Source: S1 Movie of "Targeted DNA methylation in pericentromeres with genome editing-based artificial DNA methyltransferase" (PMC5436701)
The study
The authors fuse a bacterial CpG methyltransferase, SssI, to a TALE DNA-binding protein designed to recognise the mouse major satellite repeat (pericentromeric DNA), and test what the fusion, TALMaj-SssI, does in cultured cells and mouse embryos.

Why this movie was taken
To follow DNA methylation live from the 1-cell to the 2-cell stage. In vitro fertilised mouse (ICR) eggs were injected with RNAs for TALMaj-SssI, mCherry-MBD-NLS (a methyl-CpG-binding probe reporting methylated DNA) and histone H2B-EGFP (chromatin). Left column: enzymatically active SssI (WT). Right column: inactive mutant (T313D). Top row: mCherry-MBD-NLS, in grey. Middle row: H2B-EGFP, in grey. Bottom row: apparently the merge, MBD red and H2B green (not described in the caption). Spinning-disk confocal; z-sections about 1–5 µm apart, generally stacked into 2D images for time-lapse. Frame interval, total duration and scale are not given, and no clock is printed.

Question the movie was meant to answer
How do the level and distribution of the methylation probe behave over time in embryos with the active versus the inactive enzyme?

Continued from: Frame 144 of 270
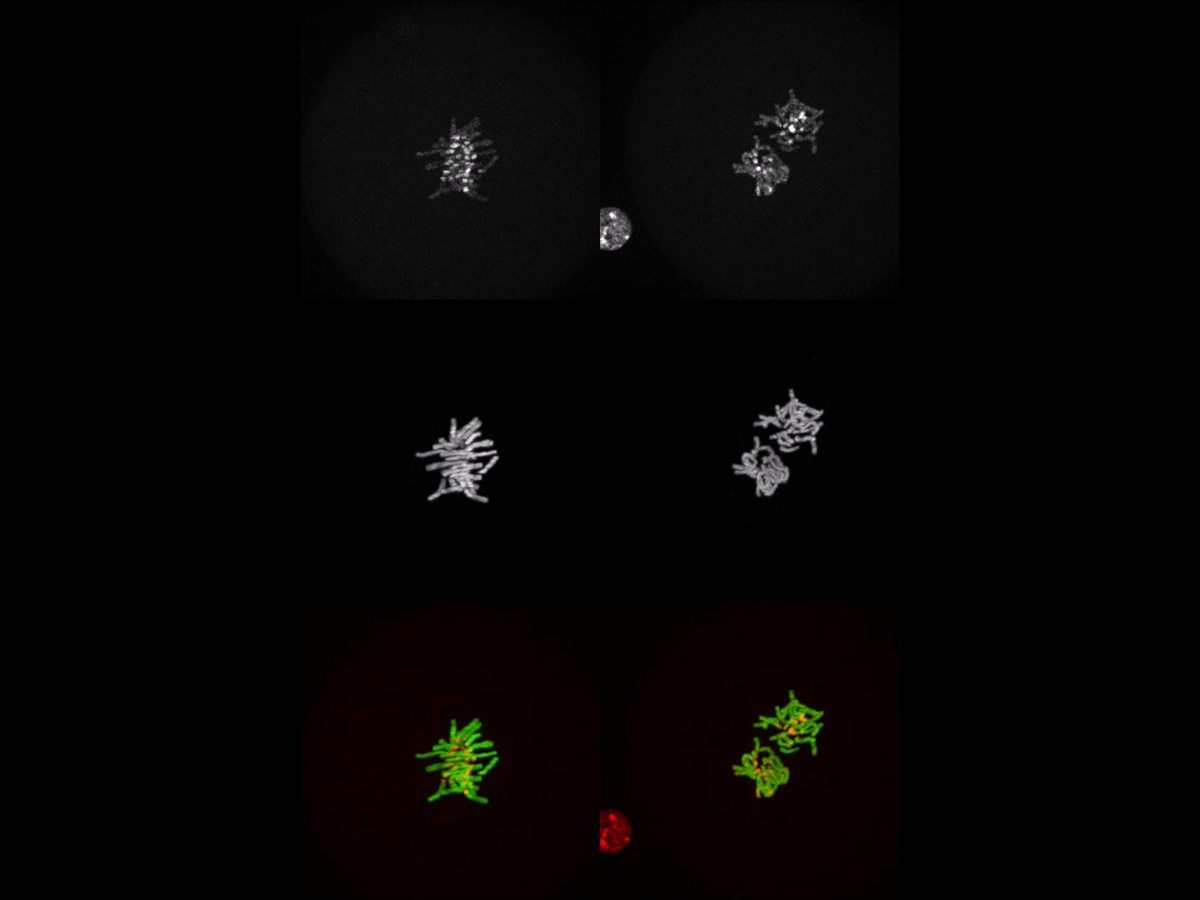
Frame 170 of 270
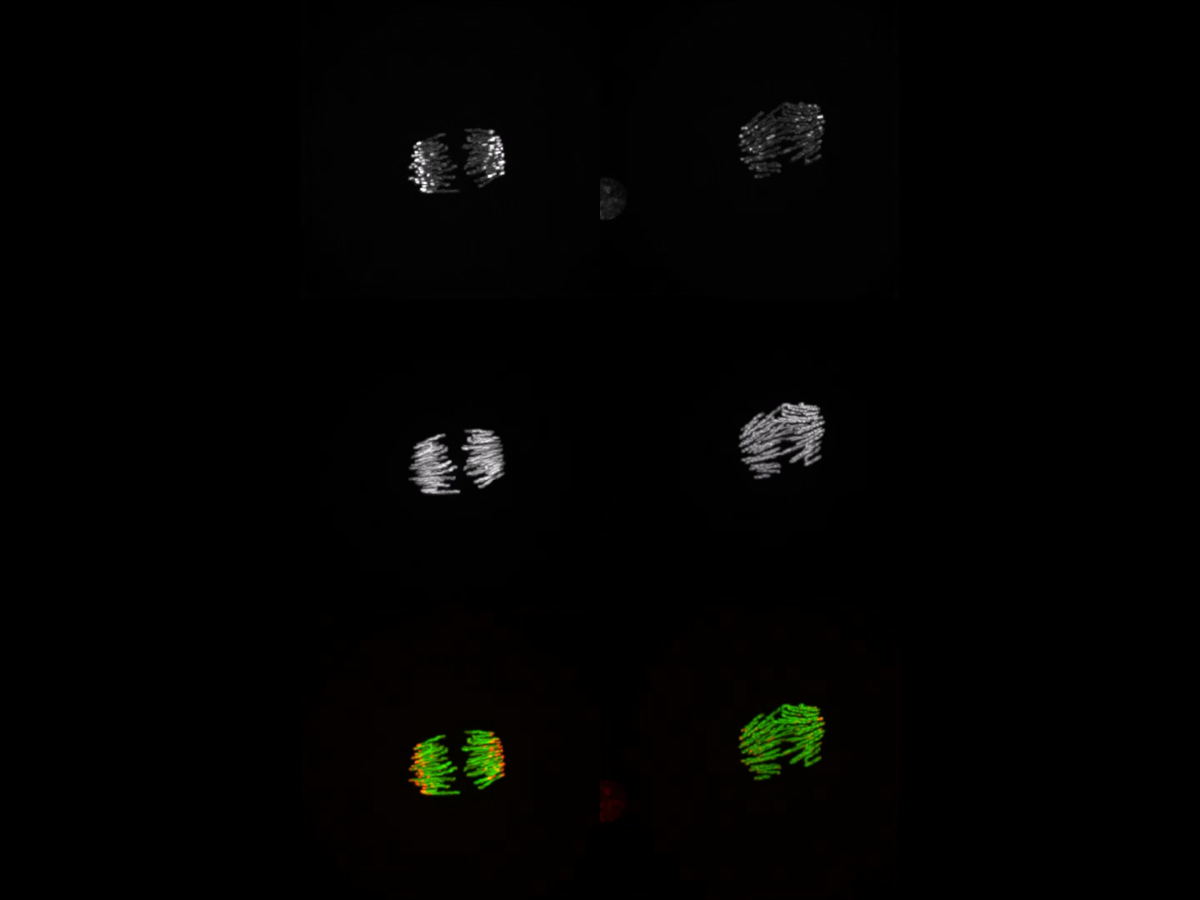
Both zygotes now enter anaphase, after the last pre-split view at frame 169: sister chromatids presumably lose cohesin and spindle microtubules pull them apart. In the active-enzyme zygote, which held its plate throughout the wait, two sets separate with a clear gap and no obvious bridge. MBD foci lead at the poleward edges while arms trail, which strongly supports pericentromeric satellite on telocentric chromosomes.

The inactive-enzyme zygote first merges its parental sets, forms a looser plate, then splits. Its two sets still overlap here only because the spindle is tilted; the rotated view of the same anaphase shows a clear gap. It takes about 29 frames from envelope breakdown to anaphase, against about 50 with active enzyme, so the active-enzyme mitosis is longer, though one zygote each cannot tie this to methylation.

The probe now differs between them. The brightest active-enzyme chromatin is about four times the typical chromosome level, whereas inactive-enzyme foci are small and only a little over twice it. Haze and polar body dim too, so rescaling or bleaching could explain falling signal over time, but the focus-to-arm contrast within one frame is harder to dismiss. It suggests SssI added satellite methylation.

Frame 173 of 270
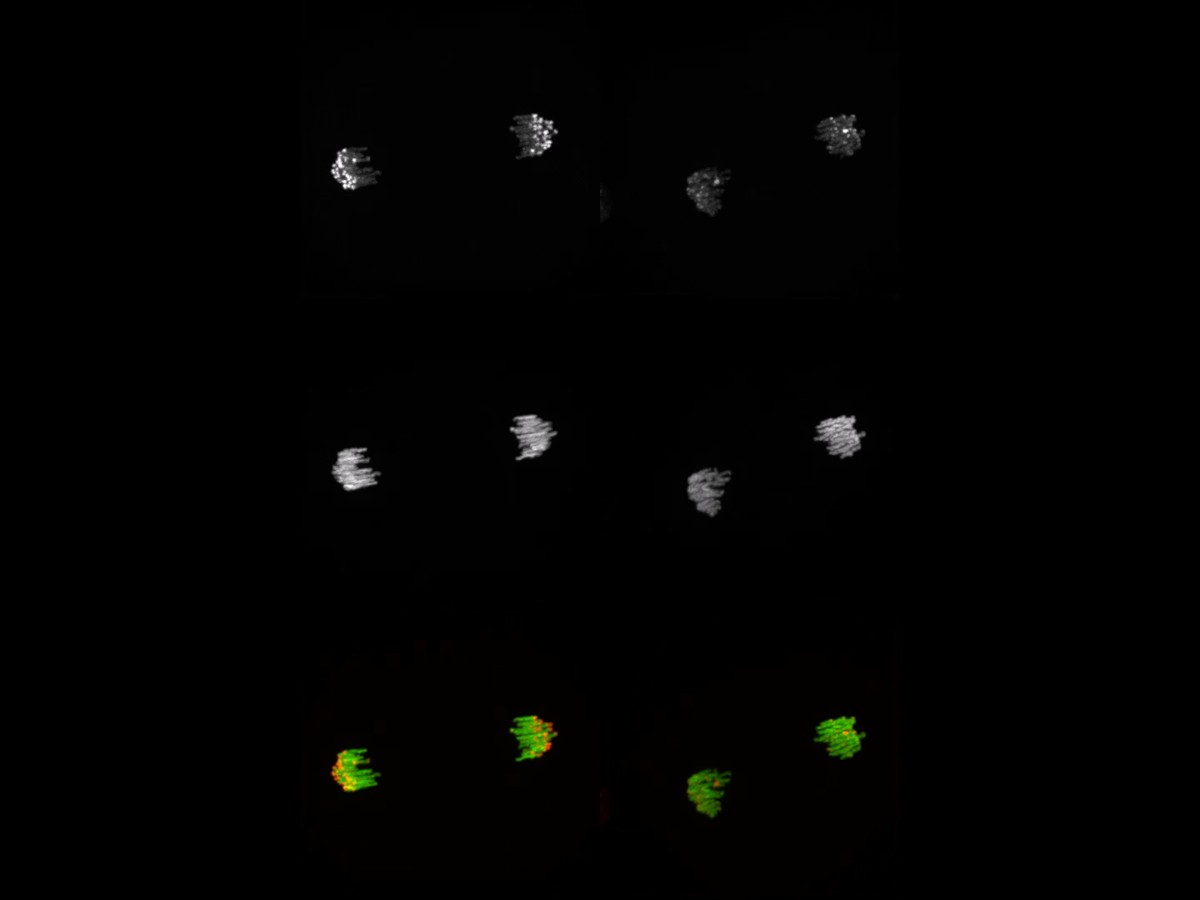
Both zygotes are now in late anaphase, carrying their sister chromosome sets far apart within three frames. Spindle elongation (anaphase B) probably drives most of this, since the gap now greatly exceeds the length of a chromosome arm. Each set also narrows and bows toward its pole, as expected when kinetochore fibres converge and shorten. H2B-EGFP shows no lagging chromosome or bridge in either zygote, so neither enzyme visibly blocks segregation here. The inactive-enzyme sets have separated fully, so their earlier overlap was not a lasting failure to separate.

In the active-enzyme zygote, MBD foci still crowd the leading edge of both sets, so the satellite methylation they probably report passes to both daughters. The inactive-enzyme sets carry mostly weak foci plus a few brighter ones, some away from the poleward edge, perhaps because of tilt or endogenously methylated sites elsewhere. The focus-to-arm difference therefore persists through segregation, supporting an effect of SssI activity. No membrane marker shows whether cytokinesis has begun.

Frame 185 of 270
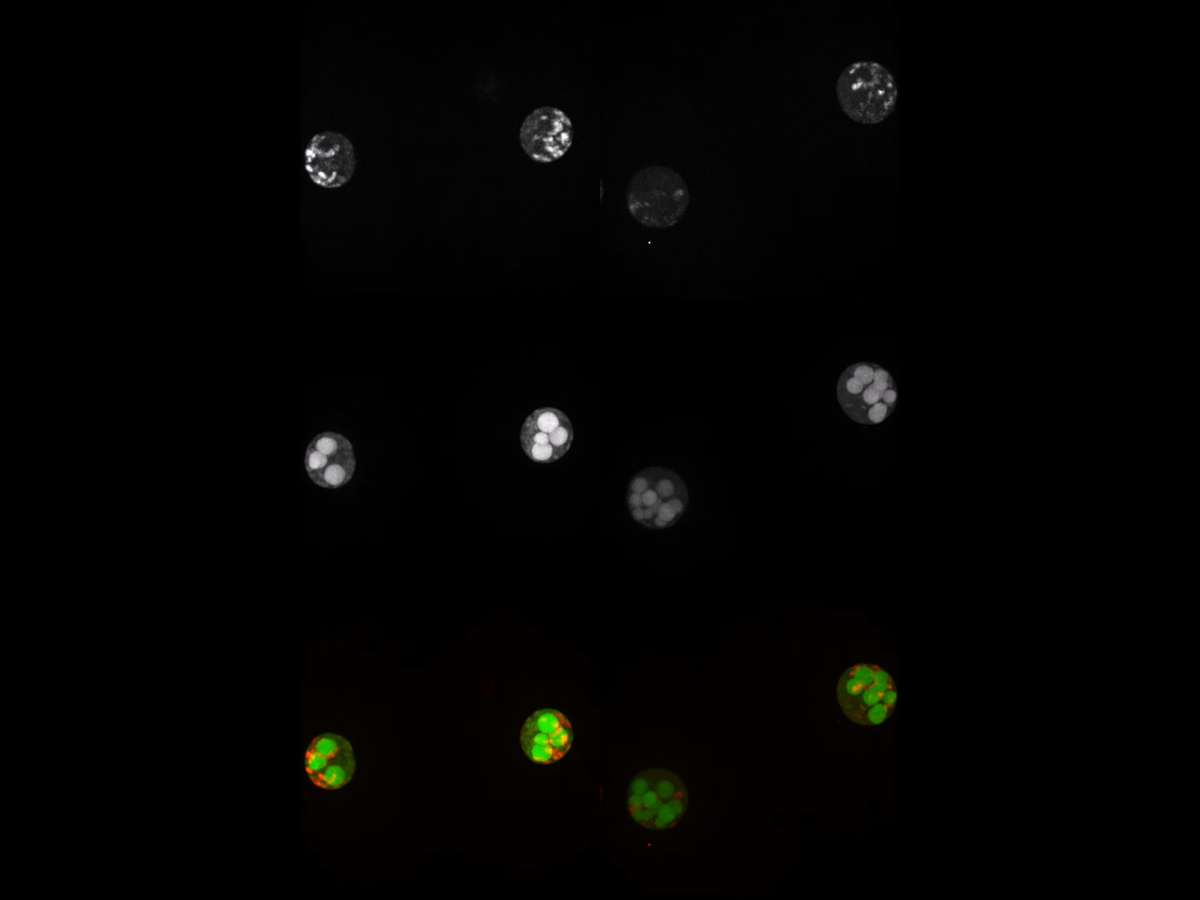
Both embryos leave mitosis and rebuild a nucleus in each daughter. The chromosome sets first pack into compact masses by frame 177. The envelope then presumably reseals, and import and decondensation swell them into round nuclei. Nucleolar precursor bodies reappear, rich in H2B-EGFP as in the pronuclei, and diffuse MBD inside the nuclei fits renewed NLS import.

The inactive-enzyme nuclei are already rounding and show nucleolar bodies by frame 179, while the active-enzyme sets stay compact until about 181, become oval nuclei with bodies at about 182 and are still smaller, with fewer, larger bodies. Extra methylation could slow decondensation, but one embryo per group, possibly started at different times, cannot show this.

In the active-enzyme daughters, separate MBD foci become bright clumps around the nucleolar bodies, many still on the former poleward side, so centromeric regions seem to keep their anaphase orientation. The inactive-enzyme daughters have weaker patches, so the difference outlasts mitosis. Their dimmer nucleus is also dim in H2B-EGFP, suggesting greater depth rather than less methylation.

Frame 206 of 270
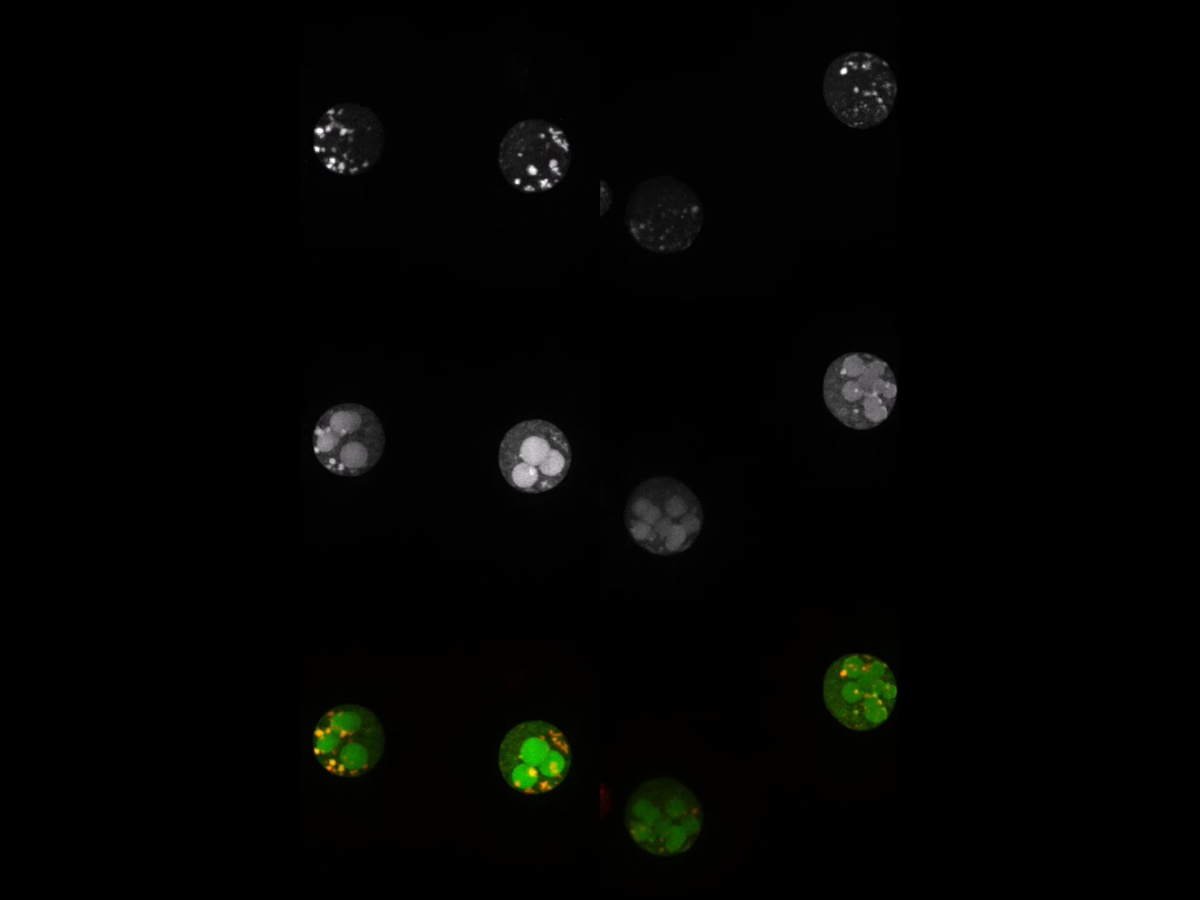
The two-cell embryos are now in interphase, and their nuclei keep swelling as chromatin decondenses and import presumably continues. The active-enzyme nuclei grow most, by about a third in diameter to nearly the size of the inactive ones, so their earlier lag looks like timing rather than a lasting block from methylation. The sister nuclei also stop moving apart at about frame 190 and begin to return toward each other in both embryos, as the outward drive of mitosis ends.

In the active-enzyme daughters, the MBD clumps gradually tighten into discrete, bright foci against a darker nucleoplasm. Small H2B-EGFP spots emerge at many of the same places, so the methylated DNA is probably packing into dense heterochromatin. In other mouse embryos this probe's major foci lie beside the kinetochore protein CENP-C (PMC4050349), and chromocentres form during the two-cell stage, so this resembles an early step. Many foci remain on the former poleward side. One nucleus goes from four nucleolar bodies to three larger ones, probably by fusion, although projection could hide one.

The inactive-enzyme daughters also resolve foci, mostly smaller and weaker with one bright exception. Compaction therefore does not require SssI activity, while the difference in satellite-like labelling persists.

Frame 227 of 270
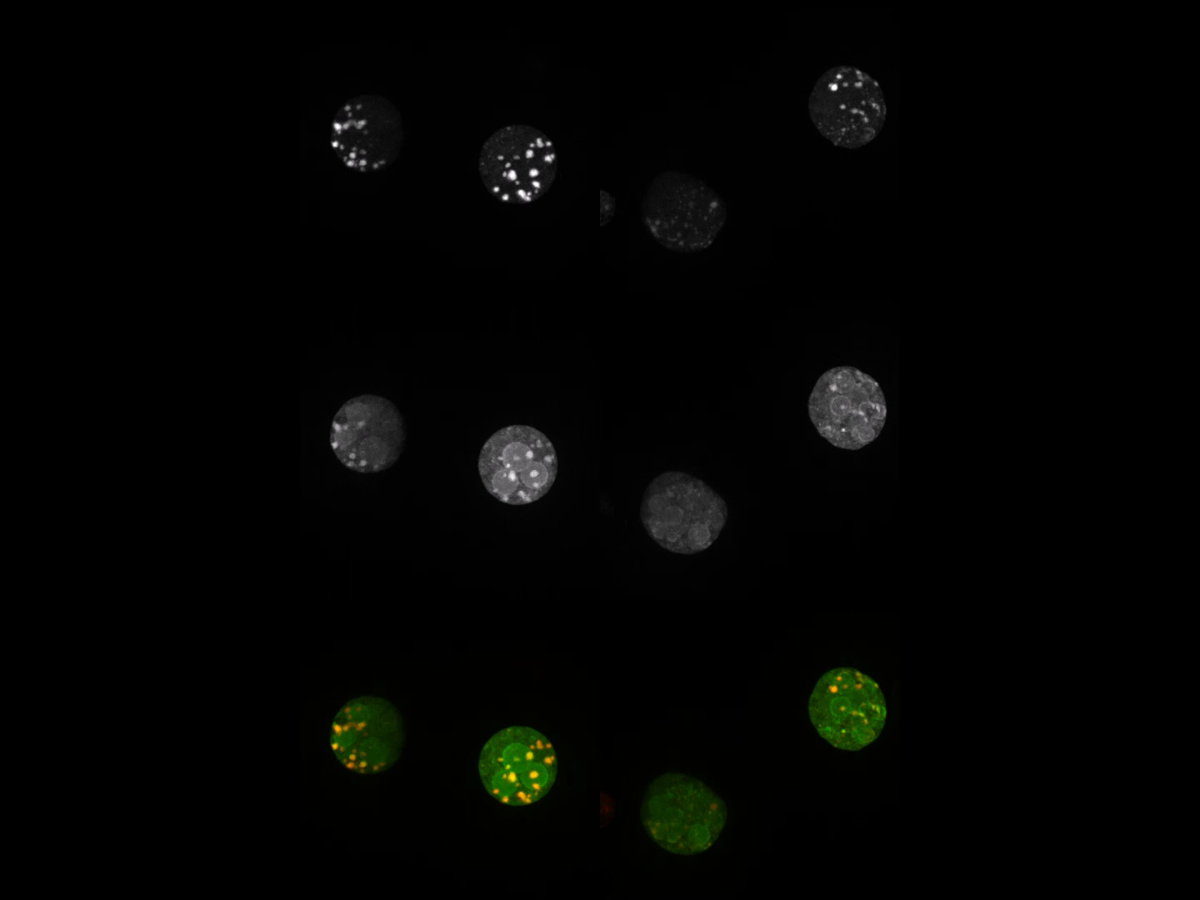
The two-cell nuclei are clearing H2B-EGFP from their nucleolar precursor bodies, probably as unincorporated histone moves into chromatin. The bodies fade towards the level of the nucleoplasm, leaving thin rims that are probably perinucleolar chromatin, while the surrounding chromatin becomes more textured. Bleaching or a display change alone would not dim the bodies selectively. DNA replication, which demands new histones, could drive the shift, but no replication marker is present. The clearest inactive-enzyme nucleus fades first, largely by frame 217, and the brighter active-enzyme nucleus follows by about 223–227, matching their order of nuclear reformation. One body in the other inactive-enzyme nucleus still retains H2B.

In the active-enzyme daughters, MBD clumps round up into compact foci that coincide with dense H2B spots, supporting continued heterochromatin packing. Inactive-enzyme foci stay mostly small and weak, so the satellite-like difference persists. One active-enzyme daughter dims overall, most in H2B-EGFP, probably partly from focal drift, so that gives no evidence of demethylation.

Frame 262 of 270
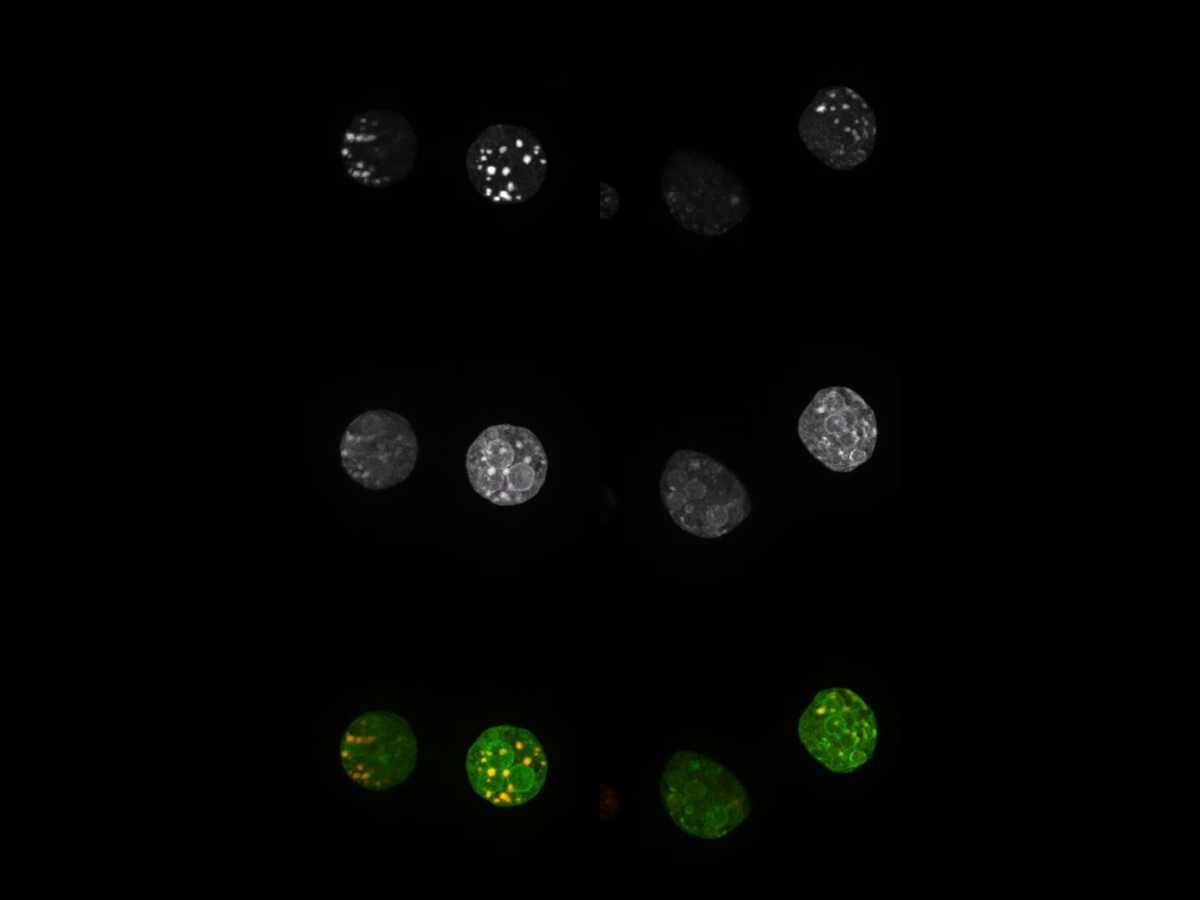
Both two-cell embryos remain in interphase, and each pair of sister nuclei keeps moving closer together, continuing an approach already under way, faster at first and then slowly. By now the distance has fallen by over 40% from its maximum in both embryos. Microtubules or actin are probably drawing each nucleus toward its blastomere's centre, although embryo rotation could contribute.

The inactive-enzyme nuclei deform as they move, one becoming egg-shaped and the other angular, while the active-enzyme nuclei stay round. Cytoskeletal forces, a slack envelope or stress could cause this; no chromosomes condense, so it is not mitotic entry. H2B-EGFP sharpens into perinucleolar rims and a chromatin network, and the last H2B-rich body now looks largely hollow, extending the earlier clearance.

In the clearer active-enzyme nucleus, MBD foci remain bright, compact and matched to dense H2B spots; its sister's are blurrier, probably from depth. Inactive-enzyme foci weaken relative to their own nucleoplasm although H2B detail improves there, so focal drift alone is unlikely. Methylation dilution by replication is possible, but so is mCherry bleaching. The satellite-like difference therefore persists through the observed two-cell interphase.

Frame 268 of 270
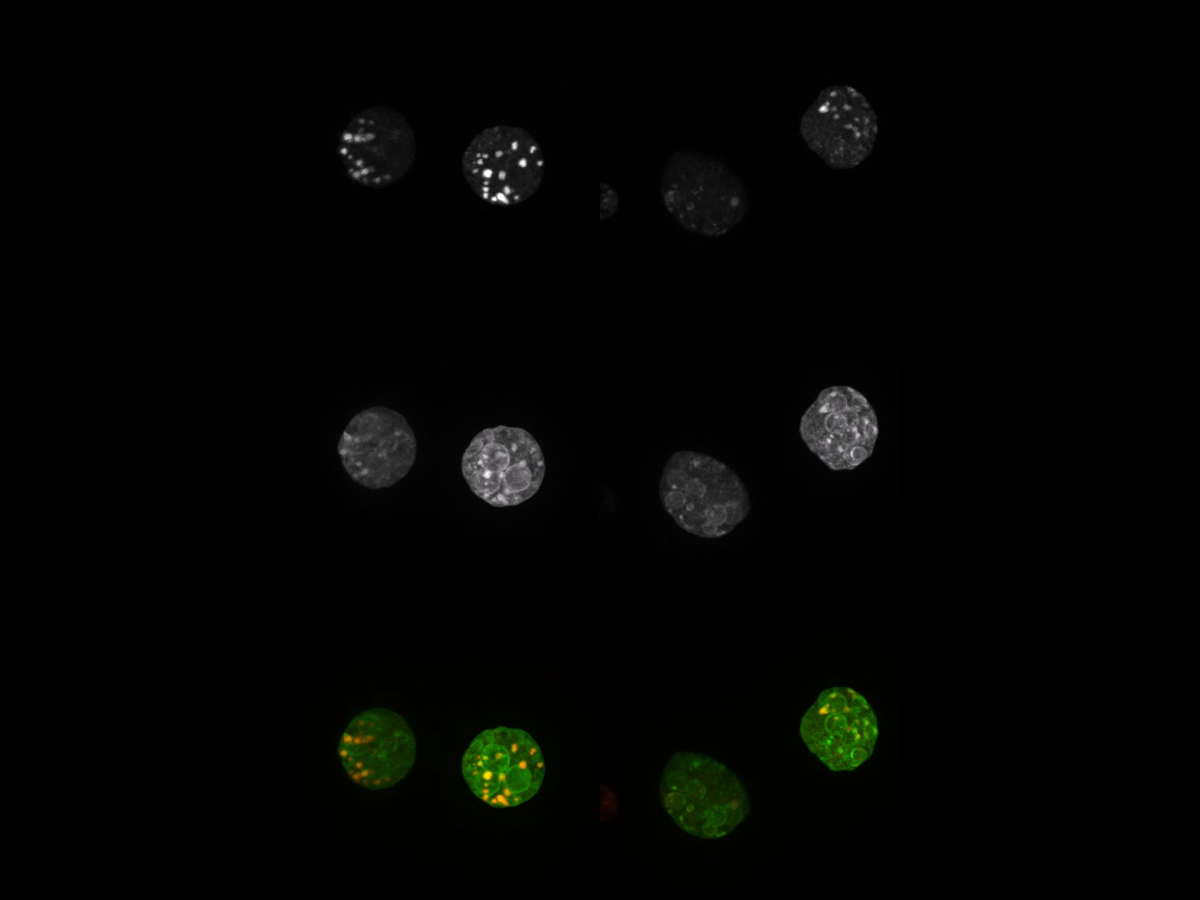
Both two-cell embryos stay in interphase and change little, so the methylation pattern now looks stable over this short interval. The nuclei drift only slightly, their nucleolar bodies keep H2B-EGFP rims, and no chromosomes condense.

In the clearer active-enzyme nucleus, the MBD foci shift modestly among the nucleolar bodies while staying bright and matched to dense H2B spots. This is probably slight nuclear rotation or local chromatin movement, rather than gain or loss of methylation. Its edge becomes faintly scalloped, so mild deformation is not confined to the inactive-enzyme embryo and is weak evidence of an enzyme effect. Its sister still has foci crowded on the former poleward side, so that chromosome arrangement has largely persisted since mitosis.

The inactive-enzyme daughters keep mostly weak foci with a few brighter ones. The embryos therefore support SssI-dependent satellite methylation surviving first division, although with one embryo per group and an uncalibrated probe, this movie cannot measure its amount.

